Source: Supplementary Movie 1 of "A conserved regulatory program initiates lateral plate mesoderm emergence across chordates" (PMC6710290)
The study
The lateral plate mesoderm (LPM) is the embryonic tissue that contains progenitors of the heart, blood, vessels, kidney and fin connective tissue. The authors use reporters built from the regulatory region of the zebrafish gene draculin (drl), already known to label the LPM, to study how this tissue first arises and what controls it.

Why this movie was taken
It is part of the basic description of the reporter in a whole living embryo. The zebrafish embryo carries drl:EGFP (green, cells with drl reporter activity) and actb2:h2afva-mCherry (magenta, a nuclear marker). It was filmed by light-sheet microscopy (SPIM); the methods give z-stacks of 402 planes every 2 min. One panel, with stage, orientation and time printed on the frames: "gastrulation", animal side up, 6 hpf at the start; "somitogenesis", anterior up and posterior down, 16 hpf at the end. The description gives the span as 50% epiboly to 10 somites. No scale bar is visible in the two frames seen.

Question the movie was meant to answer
When and where do drl reporter-positive cells appear in the embryo, and how does their arrangement change over time?

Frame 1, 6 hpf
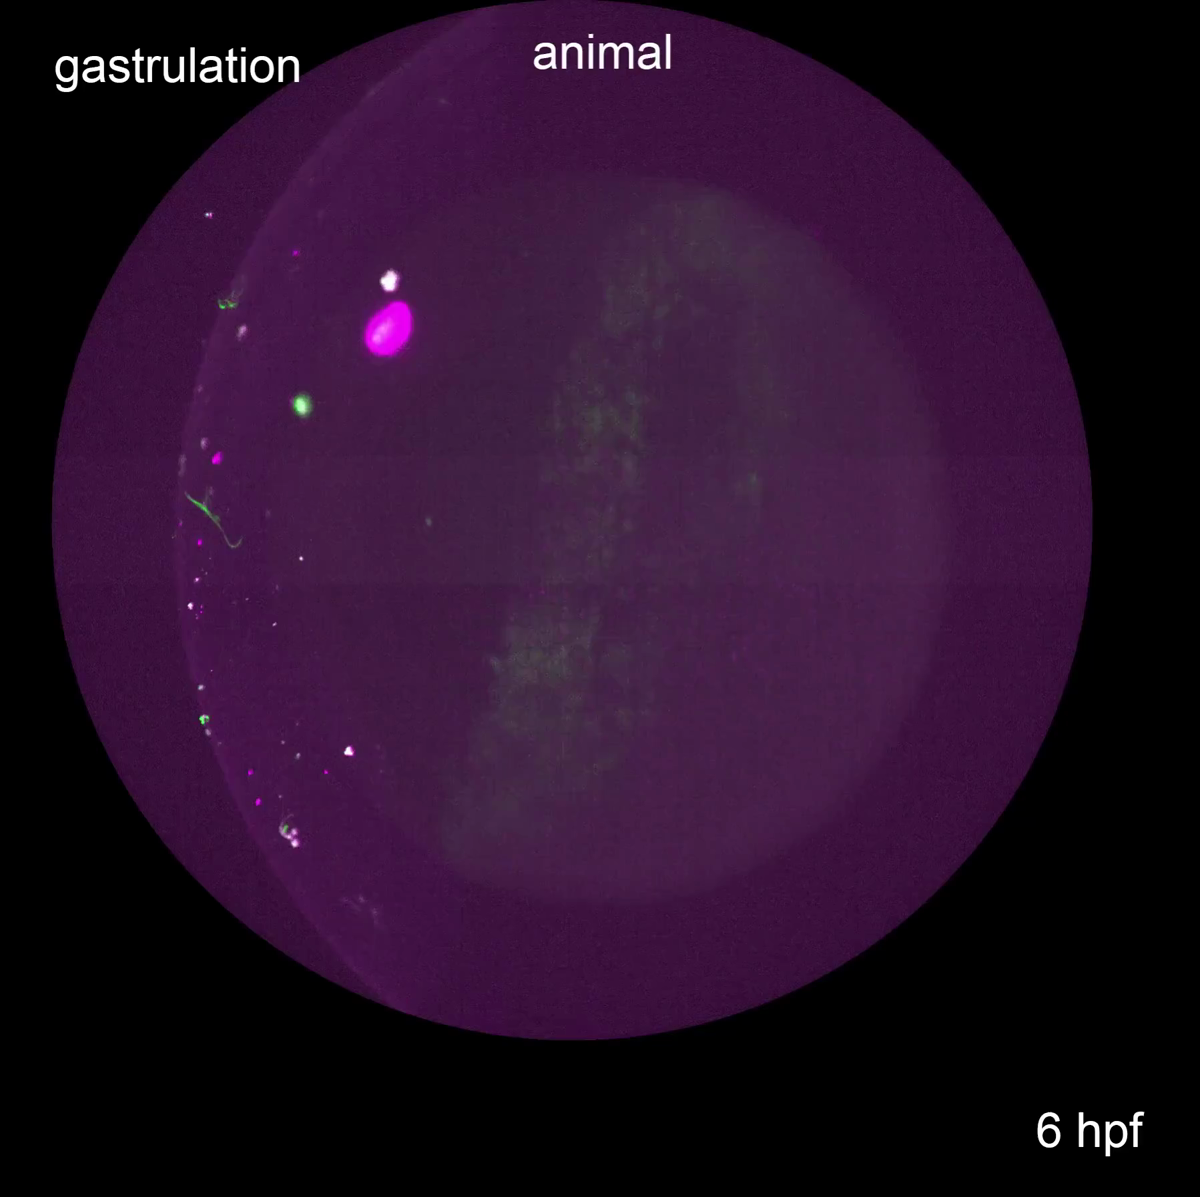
A zebrafish embryo at about 50% epiboly is a cap of blastoderm cells spreading over a large yolk. From other work, Nodal, BMP and FGF signals at the blastoderm margin specify mesendoderm there. Its cells then move inward beneath the prospective ectoderm, while convergence and extension draw them toward the future body axis. The lateral plate mesoderm, source of heart, blood, vessel, kidney and fin connective tissue progenitors, arises from this population. EGFP driven by drl regulatory DNA reports where that control region has been active, with a lag for the protein to mature and persistence after transcription stops. Histone-mCherry should mark all nuclei, placing the positive cells within the whole embryo. The movie asks when and where these cells appear and how gastrulation rearranges them.

At 6 hpf the drl reporter is already on, faintly, along the blastoderm margin. A patchy EGFP belt crosses the embryo and a second, dimmer arc lies behind it, so the two read as near and far parts of one marginal ring seen through the whole embryo. This arrangement makes diffuse yolk autofluorescence an unlikely main source; the authors' panoramic companion movie of the same reporter also shows a ring at this stage. The ring stands nearly edge-on, so the animal-vegetal axis lies across the view and not along the printed animal label. One stretch of the belt looks denser. Few cells resolve and nuclei are barely detectable, so I cannot judge what fraction is positive. No bilateral stripe of lateral plate is visible yet.

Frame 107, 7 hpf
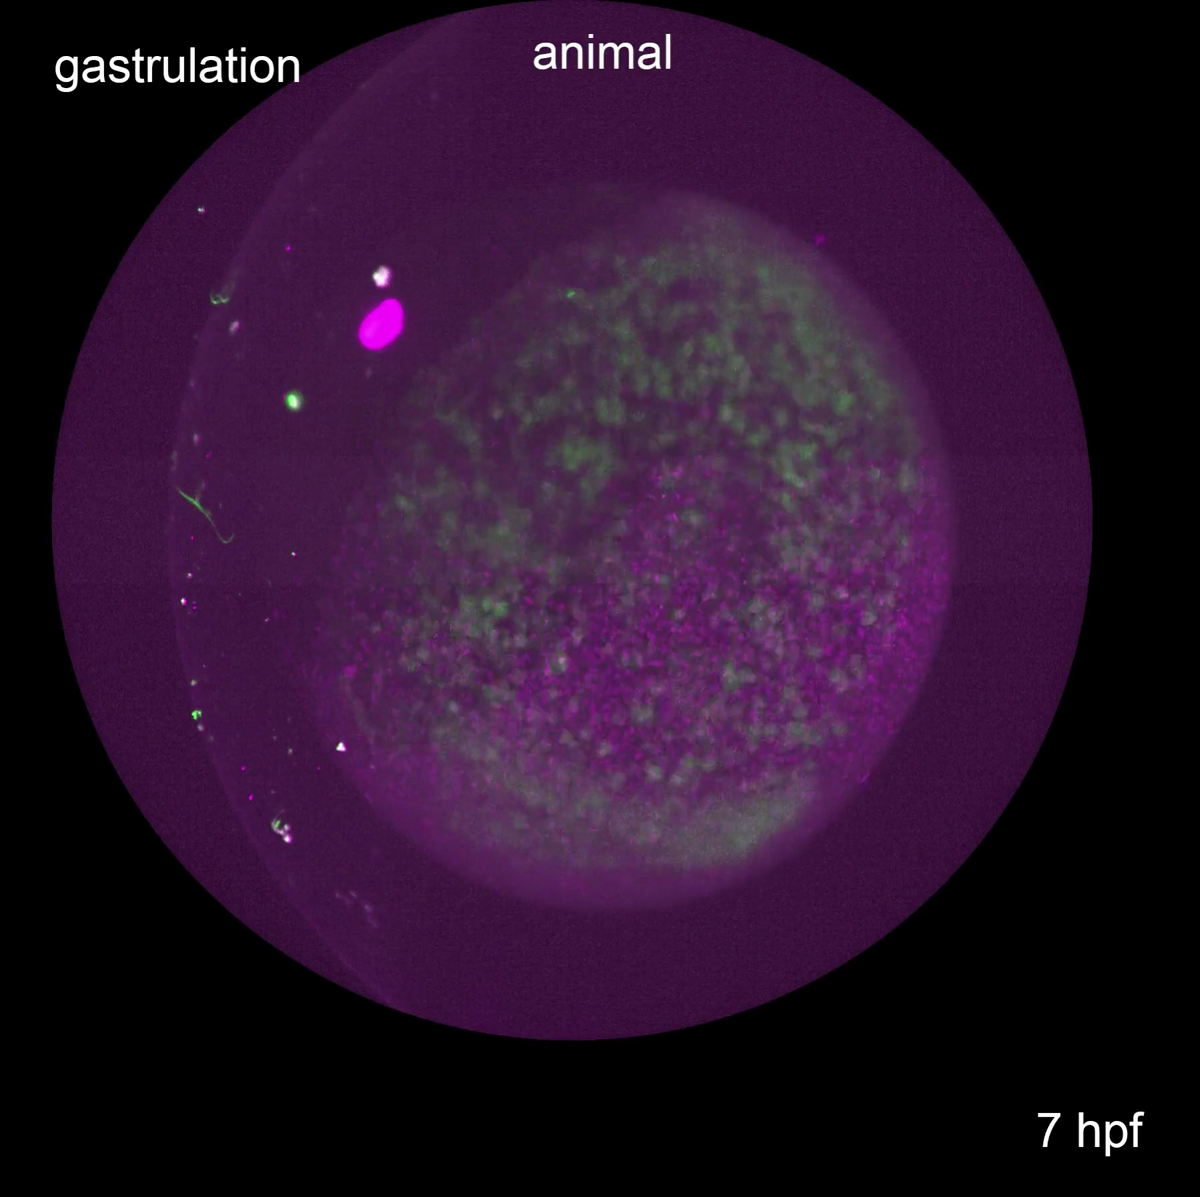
The embryo is spreading its drl-positive cells away from the blastoderm margin, and the domain changes from a narrow ring into a broad, loose field. One border of the field advances over bare yolk, as expected of the margin in epiboly, while separate EGFP-positive cells appear ever farther from that margin on the animal side. Near and far faces of the embryo are overlaid here, so part of the apparent filling is two sheets of cells seen through each other.

Internalised mesendoderm probably explains the scatter: in other zebrafish work, early endodermal cells disperse in this way while mesodermal cells migrate from the margin. The reporter alone cannot separate these fates.

One population behaves differently. The denser stretch of the ring becomes a compact, dimmer group with a smooth leading edge, and pushes toward the animal side in profile along the embryo's edge. Cohesive advance away from the margin is typical of the prechordal plate, which would put the dorsal side at this edge.

Histone-mCherry now shows many nuclei, probably as the fusion protein accumulates. Many lie among the positive cells without evident EGFP, so reporter activity appears restricted to a subset. No paired lateral stripes have formed yet.

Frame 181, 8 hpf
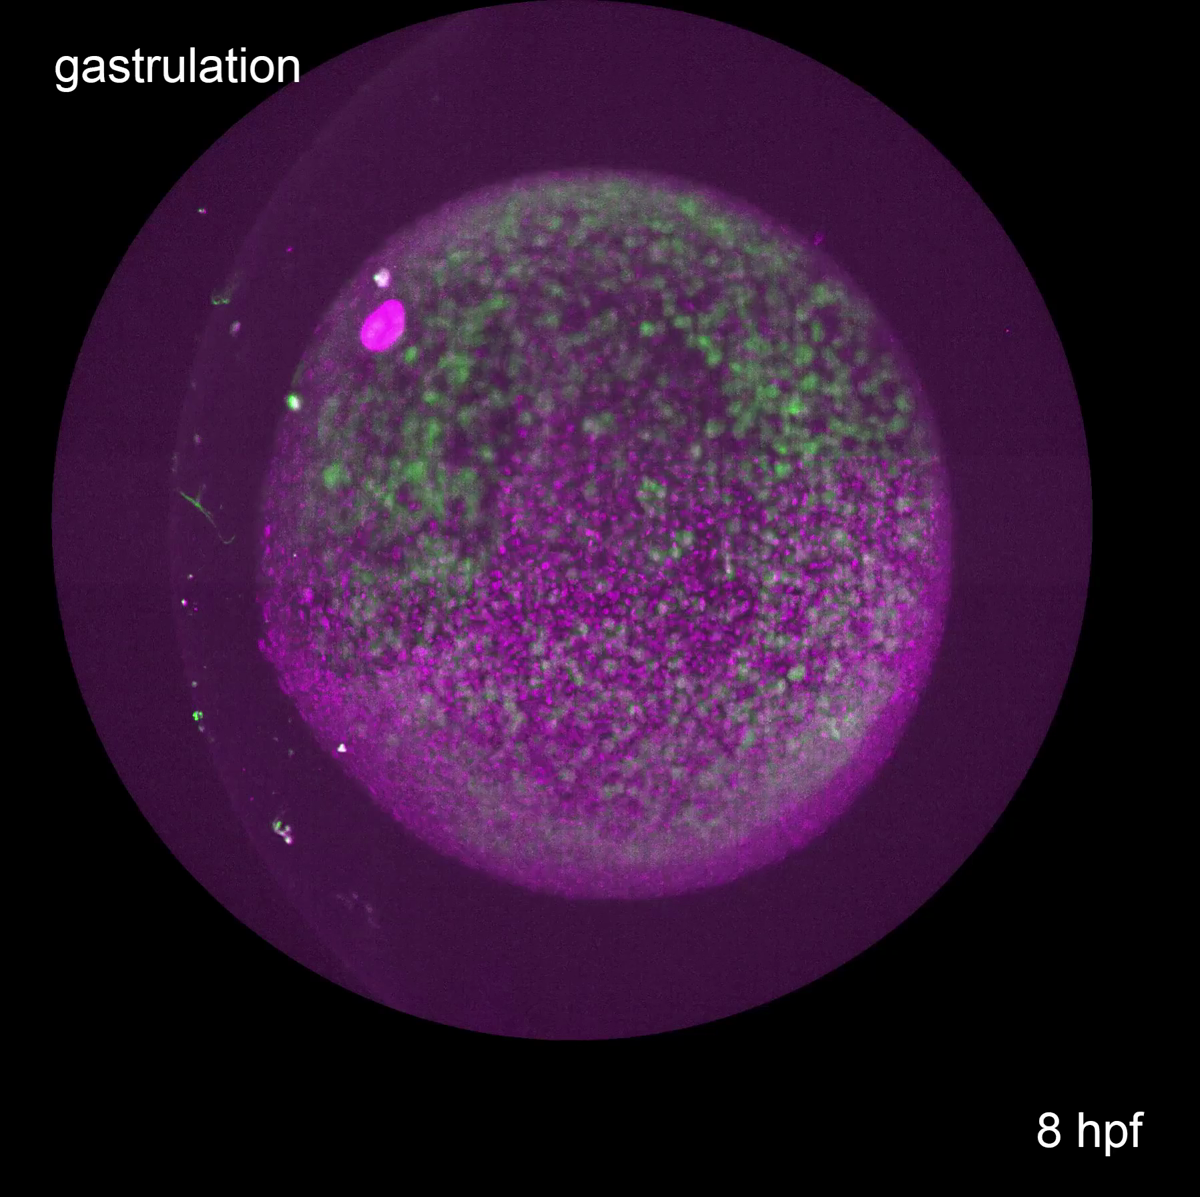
The drl-positive population is becoming regionalised while epiboly continues. EGFP-positive cells brighten and resolve as individuals, and denser fields form on either side of a reporter-poor zone, joined by a loose arch; these are not yet lateral plate stripes. Beside them, a broad oval with fewer overlaid nuclei marks where the blastoderm has not yet closed over the yolk on one face. The dense field seen there is partly the opposite wall viewed through this opening, whereas the nucleus-packed zone next to it contains both walls. The positive fraction therefore cannot be compared between regions, and a detector seam across the nuclear signal adds to the problem.

The compact EGFP-positive front keeps moving along the embryo's edge toward the animal side, still cohesive, ahead of a dimmer trail. This is how prechordal plate leads the dorsal axis in other zebrafish work, so dorsal probably lies at that edge and the central gap is unlikely to be the dorsal midline. The gap may be tissue that positive cells have not entered, or an effect of overlaying two faces.

The scattered positive cells remain compatible with endoderm: in the authors' companion movie, many scattered drl-positive cells are also sox17-positive at this stage.

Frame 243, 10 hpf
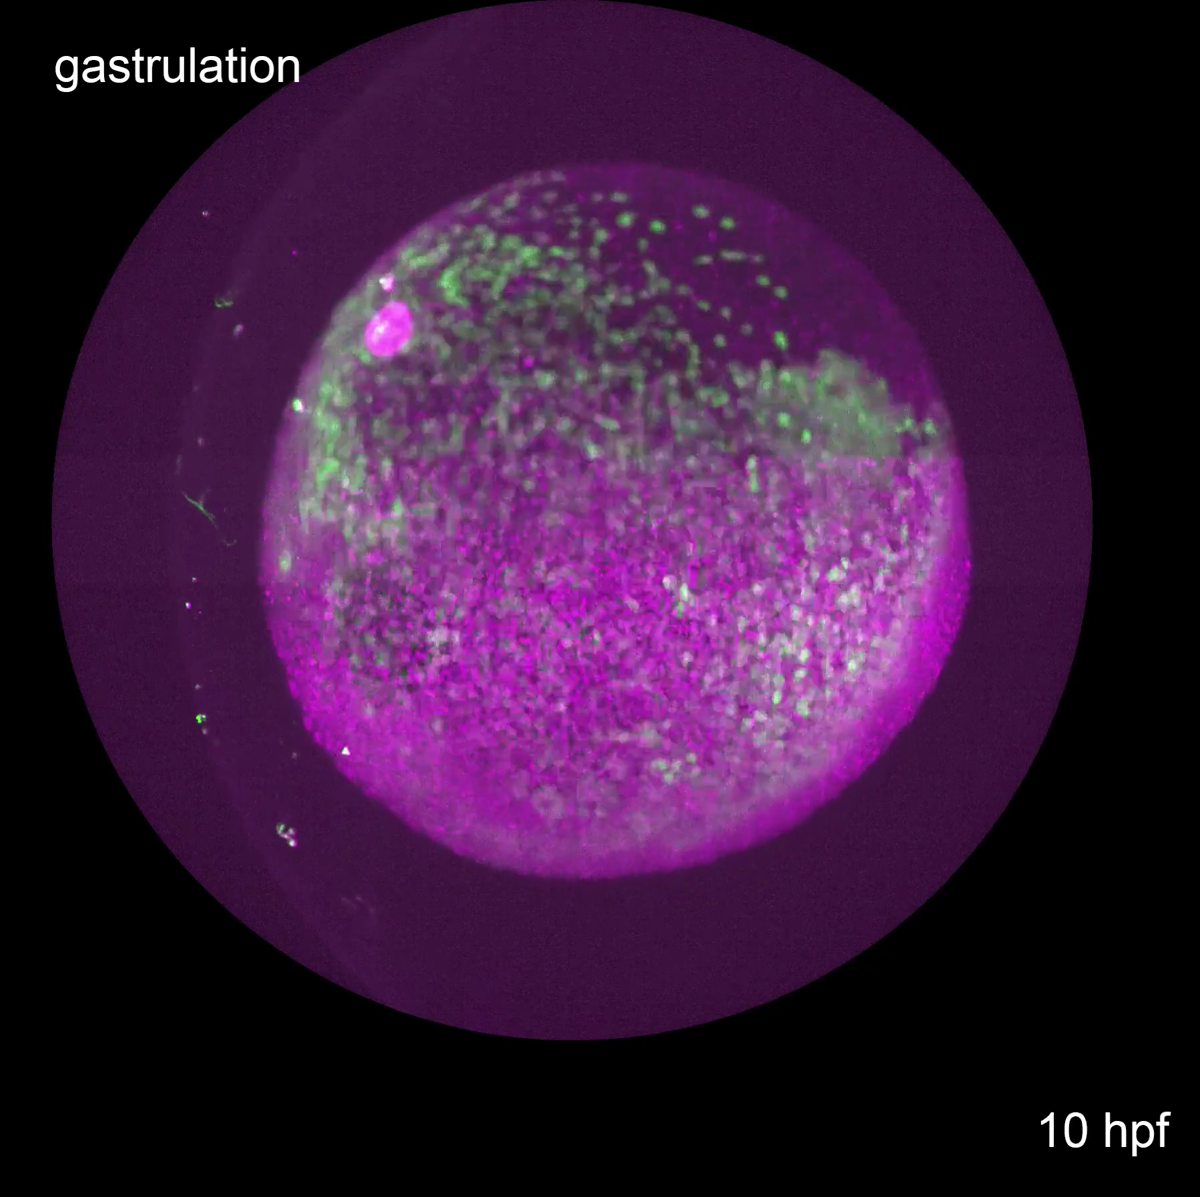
The embryo is finishing epiboly as its drl-positive population separates into dense and dispersed territories. The oval opening in the nuclear layer shrinks to a small remnant, so the blastoderm has nearly enclosed the yolk. EGFP-positive cells beside this closing blastopore compact into a bright band along the embryo's edge, consistent with mesoderm gathering there. On the opposite side the field thins to well-separated EGFP-positive cells with a cleared cap beyond them, probably the animal region they have not reached. From other work, convergence draws ventrolateral mesoderm dorsally, whereas early endoderm remains sparse, so the two populations probably differ in fate as well as density.

Late in the interval the compact EGFP-positive front rounds the embryo's edge and turns face-on as a cohesive sheet beside the sparse cells. It is the group that has been advancing from the margin since early gastrulation, so its appearance is movement into view and not new reporter onset. Position, cohesion and steady advance to the animal pole favour prechordal plate. In the authors' two-colour companion movie the matching leading drl-positive group is largely sox17-negative, which argues against anterior endoderm. The sheet's straight vegetal border coincides with an imaging seam, so its true extent is unclear. No clear paired lateral plate stripes are visible yet.

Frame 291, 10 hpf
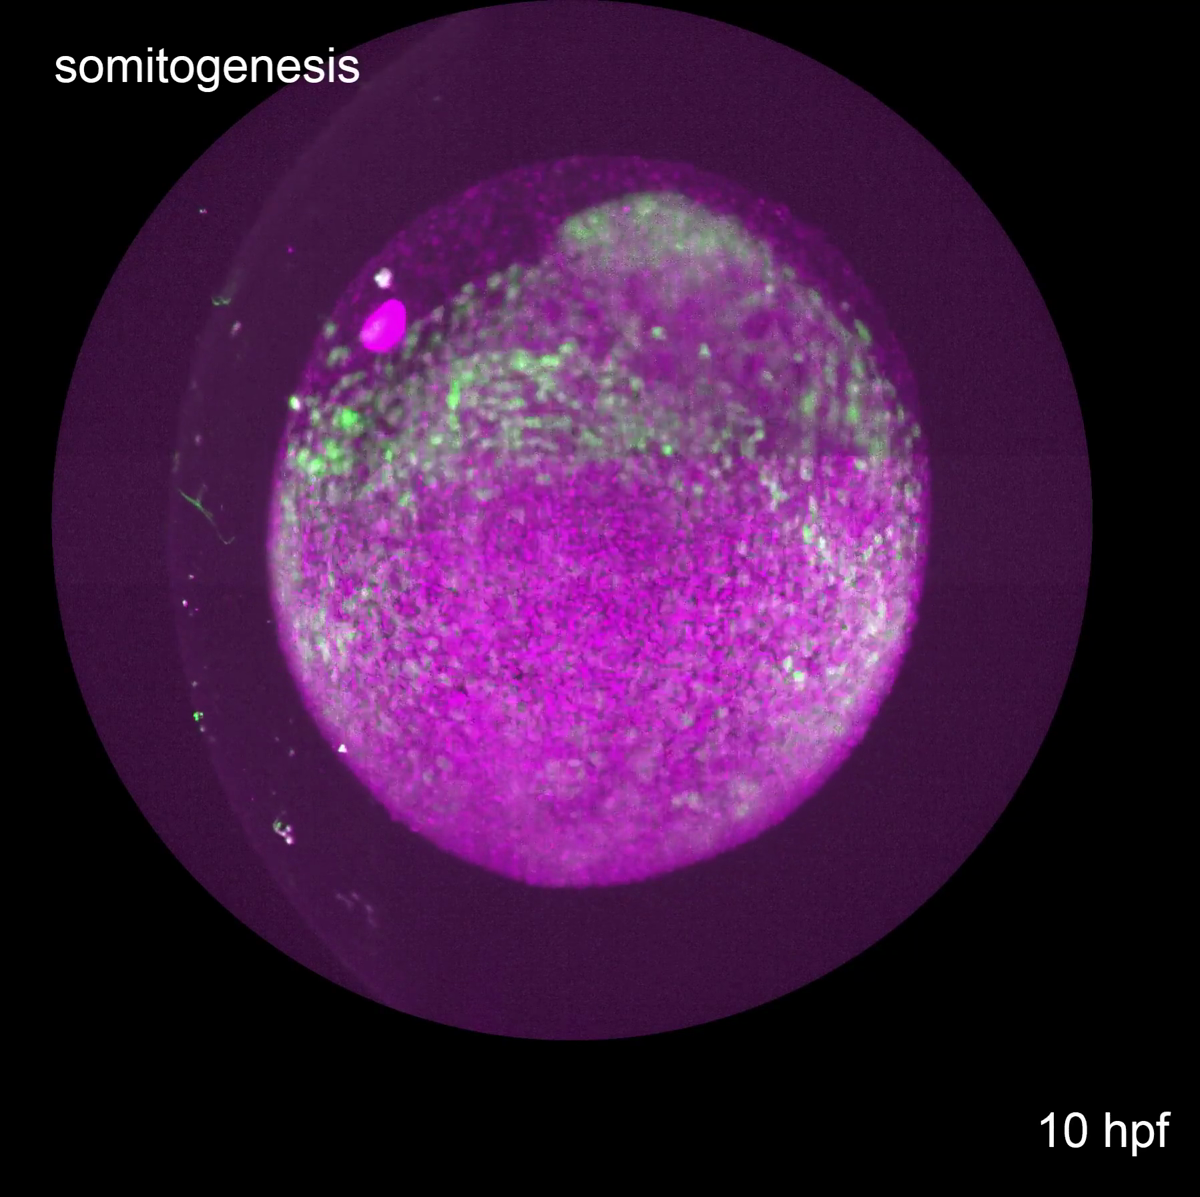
As gastrulation gives way to somitogenesis, the blastopore closes and the embryo turns its dorsal side toward the viewer. The cohesive EGFP-positive sheet moves steadily to the animal pole, now the anterior end, while many dispersed cells shift the opposite way. Near and far faces are seen through each other here, so opposite shifts are what whole-embryo rolling would produce; migration of the sheet, visible since early gastrulation, continues as well.

The sheet keeps a rounded front after clearing the imaging seam, so it is a real compact domain. Its long advance from the margin makes prechordal plate, with its anterior polster, the likely identity. Other work reports that drl:EGFP marks the future hatching gland at the anterior end (PMC4560818), the fate of the polster.

Behind it lies nucleus-rich, EGFP-poor tissue, with positive cells on both sides that are denser along the flanks farther back. This is compatible with neural plate over reporter-poor axial tissue, flanked by emerging lateral plate. The broad arch of positive cells crossing this region is probably on the far face: the ventral rim of the drl-positive mesoderm around the closing blastopore, seen through the embryo. Continuous stripes are still absent.

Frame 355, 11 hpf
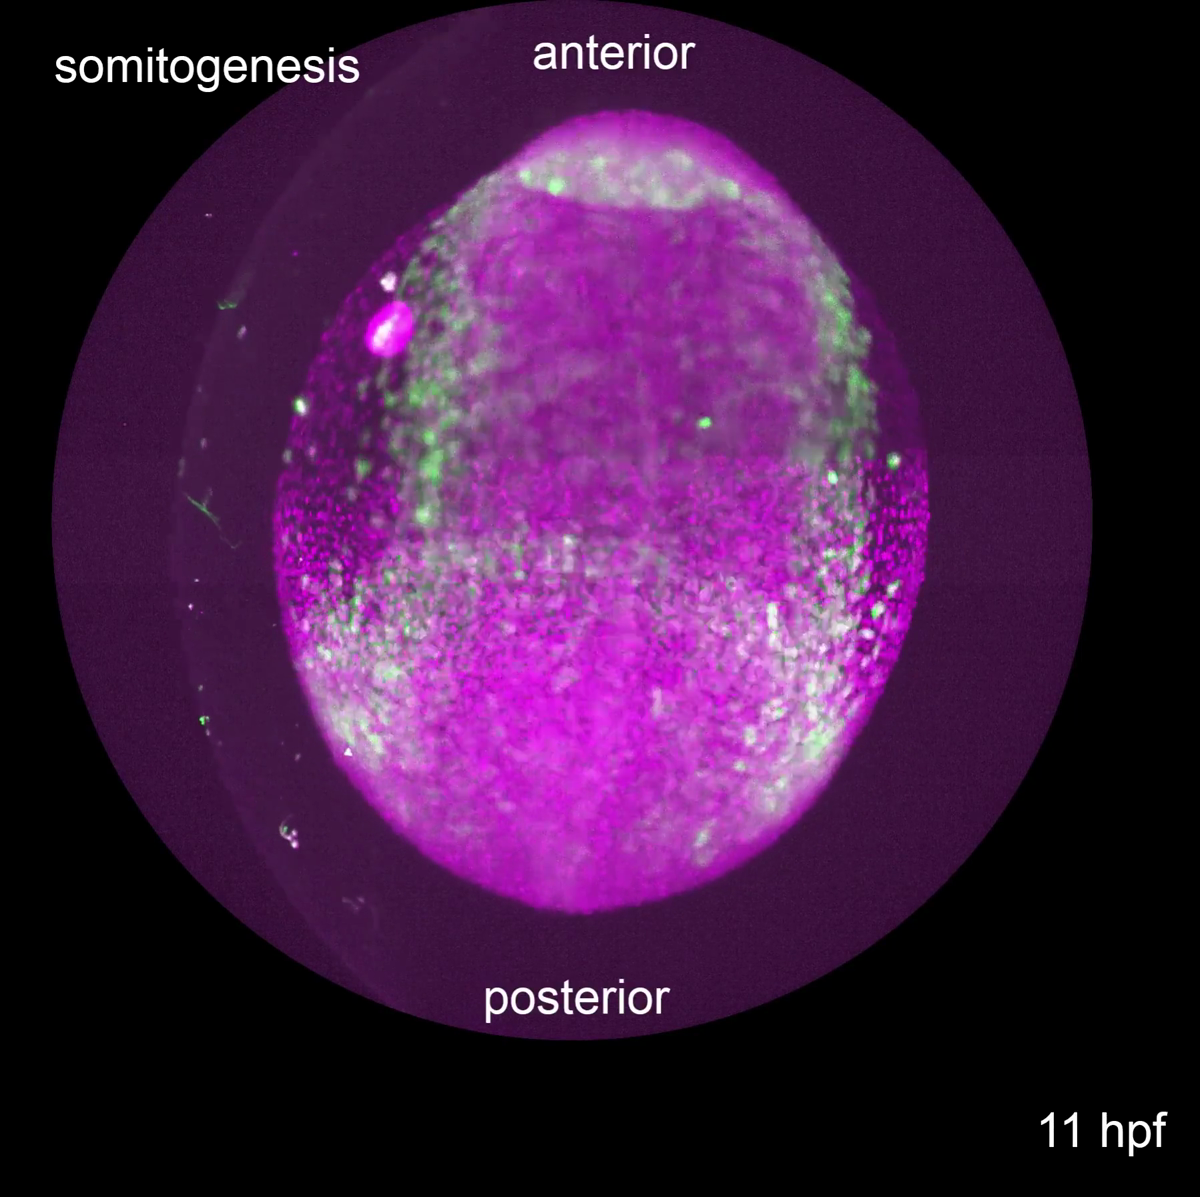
The embryo is assembling paired drl-positive bands as its body axis lengthens. EGFP-positive cells that were scattered along both flanks gather into bands beside the EGFP-poor midline territory, leaving mostly EGFP-negative nuclei farther laterally. Clearing on both sides is better explained by convergence toward the midline than by rolling, although rotation may still contribute. These bands are probably the emerging lateral plate; they remain loose, and whether they continue posteriorly past the imaging seam is uncertain.

At the front, the sheet reaches the anterior limb, flattens into a crescent with a sharp posterior edge and begins to fold toward the yolk side, as polster does ahead of the neural plate. The transverse group of positive cells is probably the ventral rim of the posterior mesoderm on the far face. It moves tailward and thins from a broad band to a narrow arch joining the two flanks. Both shifts fit an axis that is extending around the yolk while the embryo pitches, so the growing gap between sheet and arch is not by itself a measure of axial extension. The thinning probably reflects rim cells converging around the tail end, with some loss of reporter possible.

